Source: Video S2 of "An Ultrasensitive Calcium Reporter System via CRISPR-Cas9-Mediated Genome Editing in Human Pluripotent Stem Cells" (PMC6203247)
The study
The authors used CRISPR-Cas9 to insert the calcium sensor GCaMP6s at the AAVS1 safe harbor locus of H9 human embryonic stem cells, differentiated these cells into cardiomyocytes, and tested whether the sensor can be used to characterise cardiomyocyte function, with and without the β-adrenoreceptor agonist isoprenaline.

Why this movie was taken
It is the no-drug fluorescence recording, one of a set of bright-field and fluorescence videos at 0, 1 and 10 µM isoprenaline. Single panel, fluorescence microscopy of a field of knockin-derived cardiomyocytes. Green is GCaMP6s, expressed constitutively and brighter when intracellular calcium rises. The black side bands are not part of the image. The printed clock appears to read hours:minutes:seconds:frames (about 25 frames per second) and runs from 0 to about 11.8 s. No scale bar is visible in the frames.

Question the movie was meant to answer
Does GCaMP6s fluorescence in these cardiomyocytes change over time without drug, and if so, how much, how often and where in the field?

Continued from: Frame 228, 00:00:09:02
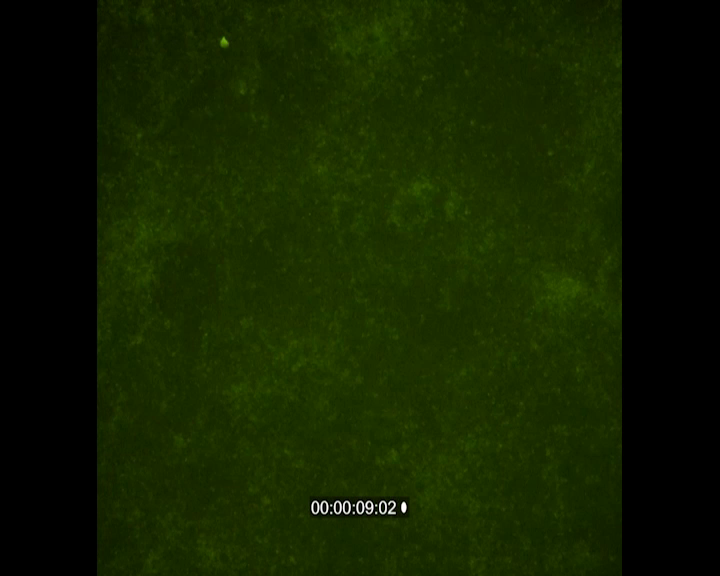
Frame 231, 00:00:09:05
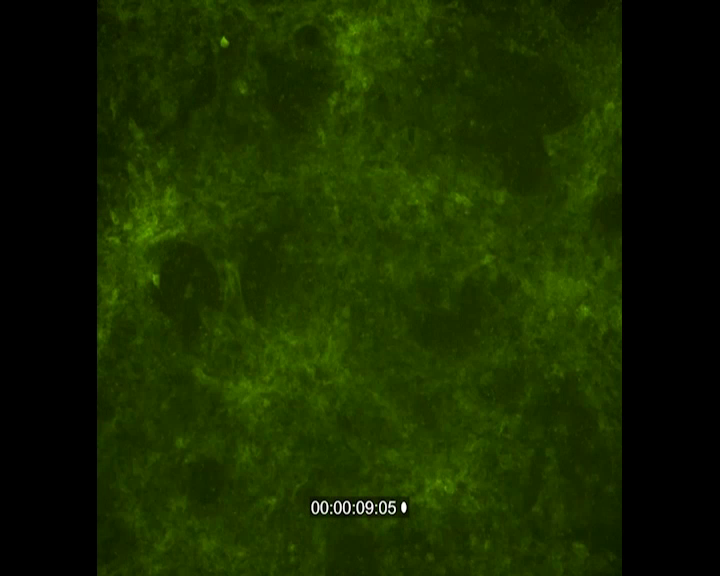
The cardiomyocytes fire a third time without isoprenaline, so the pause did not become a stop. GCaMP6s begins to rise across much of the sheet at 9:03 and climbs strongly by 9:05. Onset comes about 3.9 s after the second, against about 3.7 s before, or roughly 15 to 16 beats per minute with little variation. Pacemaker depolarisation may have reached threshold slightly later this time, but the difference is close to the timing limit, and two intervals cannot distinguish ordinary variability from progressive slowing.

Cells near the compact bright body lead again, with about half of their 9:05 signal already present at 9:03, against about a third at the opposite corner. The third repeat supports excitation sweeping in from that side in under a tenth of a second, although a slower upstroke in the far cells is still possible. The strongest patches, the strands beside the dark oval and the rim cell are all visibly brighter in the first step. The small body inside the oval is late: it has made a smaller share of its rise than the sheet in both steps, as in earlier beats, which fits weak coupling or slow calcium handling. The compact bright body again barely changes.

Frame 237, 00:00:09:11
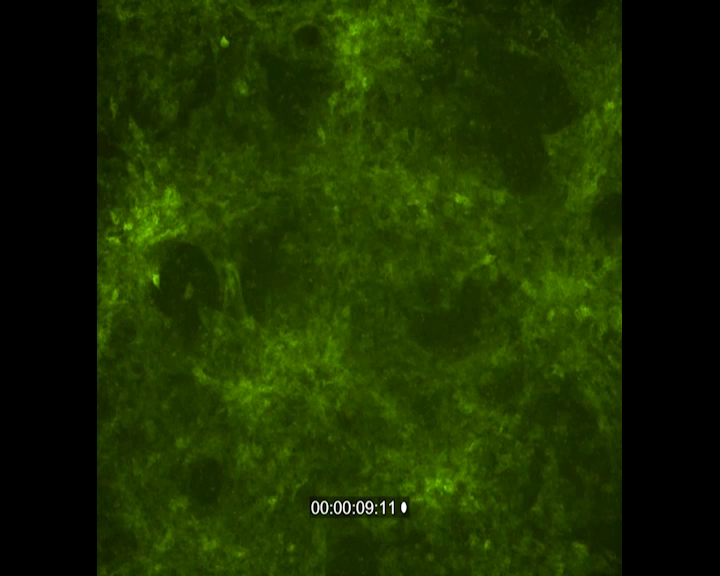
The cardiomyocytes continue filling with calcium in the third beat and approach its peak. GCaMP6s holds from 9:05 to 9:07, steps up across the whole sheet at 9:08, then gains only a little by 9:11, about 0.3 s after onset. The first two beats also slowed at about this stage, so each action potential probably triggers a similar course of L-type entry and sarcoplasmic reticulum release. A longer diastole could allow more store refilling and channel recovery, but no larger transient is apparent.

The strongest patches and the strands beside the dark oval brighten with the sheet, while the far corner makes up its small delay. The small body inside the oval is distinct by 9:08 and still gaining at 9:11, so it fills behind the sheet as before. The rim cell also keeps gaining slightly to 9:11, as it did in the second beat, though its delay is small. The oval's interior stays dark, and the compact bright body is little changed. Contraction remains unresolved.

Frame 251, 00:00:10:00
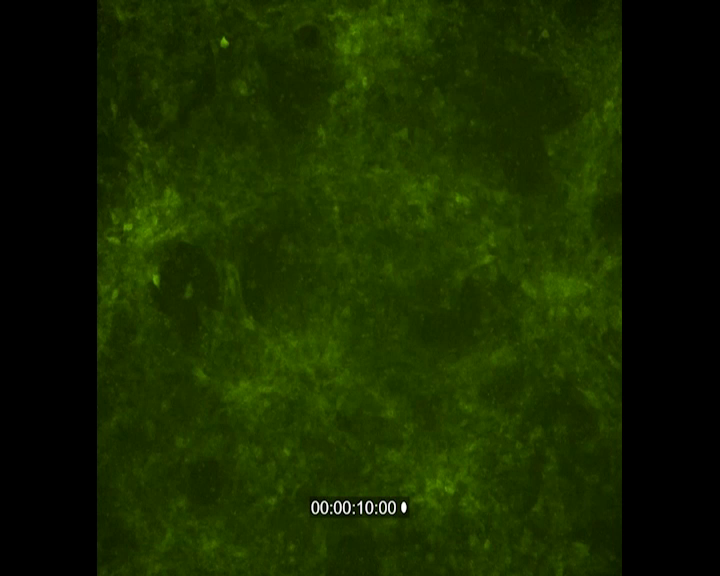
The cardiomyocytes reach the peak of the third beat and pass into calcium clearance. GCaMP6s is near its maximum from about 9:12 to 9:18, begins to slip at 9:19, then falls more steeply across the whole sheet through 9:22 and 10:00. About 0.9 s after onset roughly half of the rise is gone, as at this stage of the first two beats, and the rise itself matched theirs within a few percent. The slightly longer diastole before this beat has therefore not visibly changed the transient, suggesting that SERCA and the sodium-calcium exchanger again face a similar load, though slow sensor unbinding could hide small differences.

The strongest patches lose most signal and the strands beside the dark oval fade with them, again without a trailing edge. The rim cell stays conspicuous while its neighbours dim because its rise was so large, not because it clears calcium distinctly late. The small body inside the oval and a few dim cells around the largest dark area do lag again, holding more of their rise than the sheet. The patch near the sheet's edge also stands out as the rest fades, fitting its higher resting signal. The oval's outline does not visibly shift, so contraction remains unproven.

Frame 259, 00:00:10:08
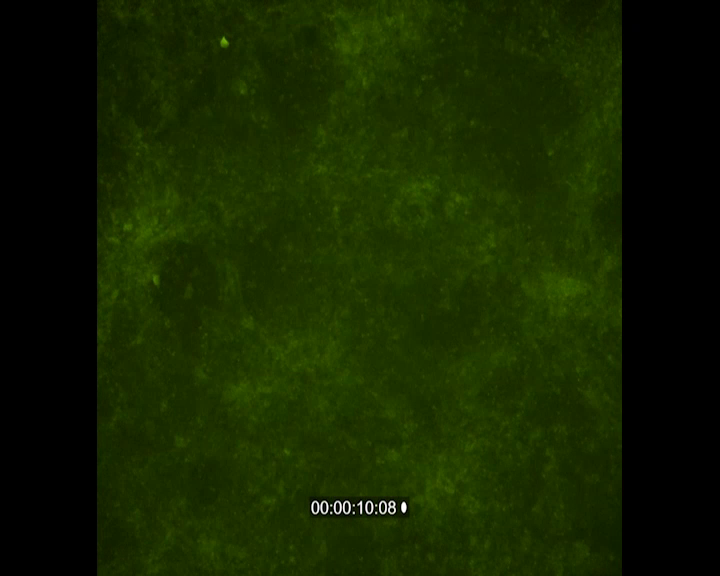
The cardiomyocytes clear most of the third beat's calcium and approach diastole. GCaMP6s falls across the whole sheet in steps at about 10:02, 10:05 and 10:08, leaving about a quarter of the rise 1.2 s after onset. The second beat was at a similar level at this time, so the longer wait before the third beat has not visibly altered recovery. Because distant cells fired within a tenth of a second of each other and clear calcium at similar rates, each cell's own SERCA and sodium-calcium exchanger could keep recovery synchronous without a spreading signal. In cardiomyocytes generally, β-adrenergic stimulation relieves phospholamban's brake on SERCA, so this drug-free decay is a useful baseline for isoprenaline, although slow sensor unbinding could mask some acceleration.

The strands beside the dark oval nearly vanish, and the small body inside it is only faintly visible. The rim cell dims too but remains distinct, as expected from its large rise. The patch near the sheet's edge and the compact bright body retain their signals, and no cell re-fires.

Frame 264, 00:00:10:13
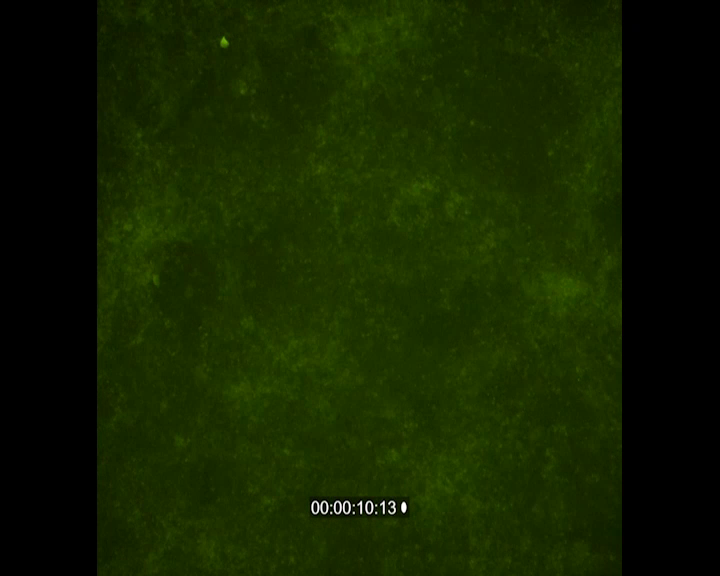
The cardiomyocytes are in the slow final part of calcium clearance after the third beat. GCaMP6s declines little across the sheet from 10:08 to 10:12, then drops slightly everywhere at 10:13, about 1.4 s after onset. The first beat flattened at this same stage. With free calcium probably near diastolic levels, SERCA and the sodium-calcium exchanger have less to remove, and calcium leaving the sensor may account for much of what remains. The abrupt last step probably combines a smooth decline with a video-encoding refresh, so it should not be read as a burst of removal.

The strands beside the dark oval and the small body inside it have almost disappeared. The rim cell dims markedly, in step with the sheet, and so shows recovery rather than sustained calcium overload. The patch near the sheet's edge and the compact bright body keep their resting signals. No cell re-fires, so all three beats have declined without a visible early afterbeat.

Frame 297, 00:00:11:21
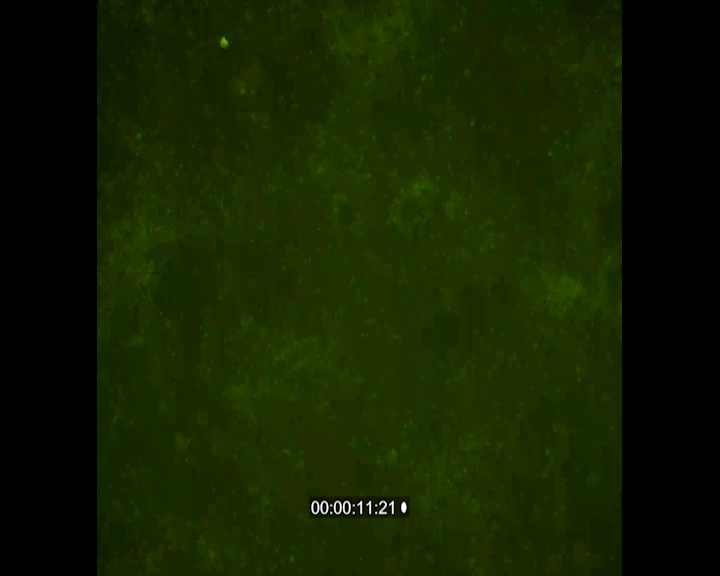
The cardiomyocytes finish the third calcium transient and return to diastole. GCaMP6s loses only a little more signal across the sheet until about 10:24, then stays nearly flat to 11:15; the blockier, smoother look at 11:21 is video encoding and should not be read as further calcium loss. The rim cell fades into its surroundings after 10:20 and recovers fully, as after the second beat. The patch near the sheet's edge and the compact bright body keep their signals.

No fourth beat appears, but only about 2.7 s have passed since the third onset, shorter than both earlier intervals, so this is not evidence of a pause. Without drug, then, the cells fired three sheet-wide transients about 3.7 and 3.9 s apart, probably through spontaneous pacemaking and fast electrical coupling, each led by cells on the same side of the field. Calcium fell back to a similar resting signal each time. Whether the rhythm is slowing, where the pacemaker cells lie and how strongly cells contract remain unresolved.

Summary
These stem-cell-derived cardiomyocytes behave as a connected sheet that beats without drug. Each beat probably starts with spontaneous pacemaker depolarisation and spreads electrically through gap junctions. In cardiomyocytes generally, L-type calcium entry then triggers sarcoplasmic reticulum release, and SERCA and the sodium-calcium exchanger restore rest. GCaMP6s reports the calcium part of this cycle; voltage and currents are inferred.

The sheet rested until about 1:13 (clock seconds:frames), then fired three transients, with onsets near 1:13, 5:06 and 9:03. In each, GCaMP6s rose abruptly across most of the field, peaked about 0.4 to 0.5 s after onset and fell more slowly, to half by about 0.9 s and to about a tenth by 1.5 s, with a faint tail to about 2 s. Slow sensor unbinding probably lengthens this decay: GCaMP6s and related sensors lose signal at only about 1 to 5 per second at 20 °C (PMC5138832). No early afterbeat or local diastolic flash was resolved. The signal returned to a similar low level each time, drifting down slightly over the movie, and the recording ended in diastole before a fourth beat was due.

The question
Yes: GCaMP6s fluorescence changes repeatedly without drug. Three beats came about 3.7 and 3.9 s apart, roughly 15 to 16 per minute, with onset timing good to about 0.1 s. Mean brightness of the sheet rose about 40% above rest in each beat, with the three rises alike within about 5%; the strongest patches roughly doubled, and dark areas changed by only a few percent, probably scattered light. These are display values with background included, so they are not calcium concentrations. Nearly the whole sheet responded, most strongly in the same patches each time. Rest at 0:00 and 11:21, the second peak around 5:17, and the third onset at 9:03–9:05 show this best. The answer is clear for whether and where, and reasonable for how often from only two intervals.

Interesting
First, cells near the compact bright body led every beat, and the diagonally opposite corner followed by roughly 50 to 80 ms, while recovery showed no matching delay. A faint rise in the leading corner even preceded the first two sheet-wide steps. This suggests an excitation front entering from that side, though a slower upstroke in the far cells could contribute. The pattern is fairly certain; the pacemaker's location is not. Fast voltage mapping of a wider field would test it.

Second, the small body inside the dark oval rose and fell late in all three beats, passing half-decline about 0.13 s after the sheet, and a few dim cells around the largest dark area lagged too. Slower calcium removal, a longer action potential, weak coupling or excess sensor could explain this. The bright cell on the oval's rim only looks slow because its rise was so large. Single-cell recordings with a faster dye, then caffeine pulses or SERCA inhibition, would help separate these.

Third, the dark areas barely respond, and the patch near the sheet's edge is bright at rest yet rises less, relative to its resting signal above background, than the rest of the sheet. In the bright-field companion movie of the same field, the dark areas look smooth and flat with scattered cell-like outlines, so thinly spread cells that are not beating cardiomyocytes, or that have silenced the sensor, seem likelier than dense muscle. AAVS1 transgenes can be silenced during cardiomyocyte differentiation (PMC7401084). Staining for GCaMP and troponin, and ionomycin with zero and saturating calcium, would test both. That bright-field movie also shows only very small beat-related movement, which fits contraction being invisible by eye here.

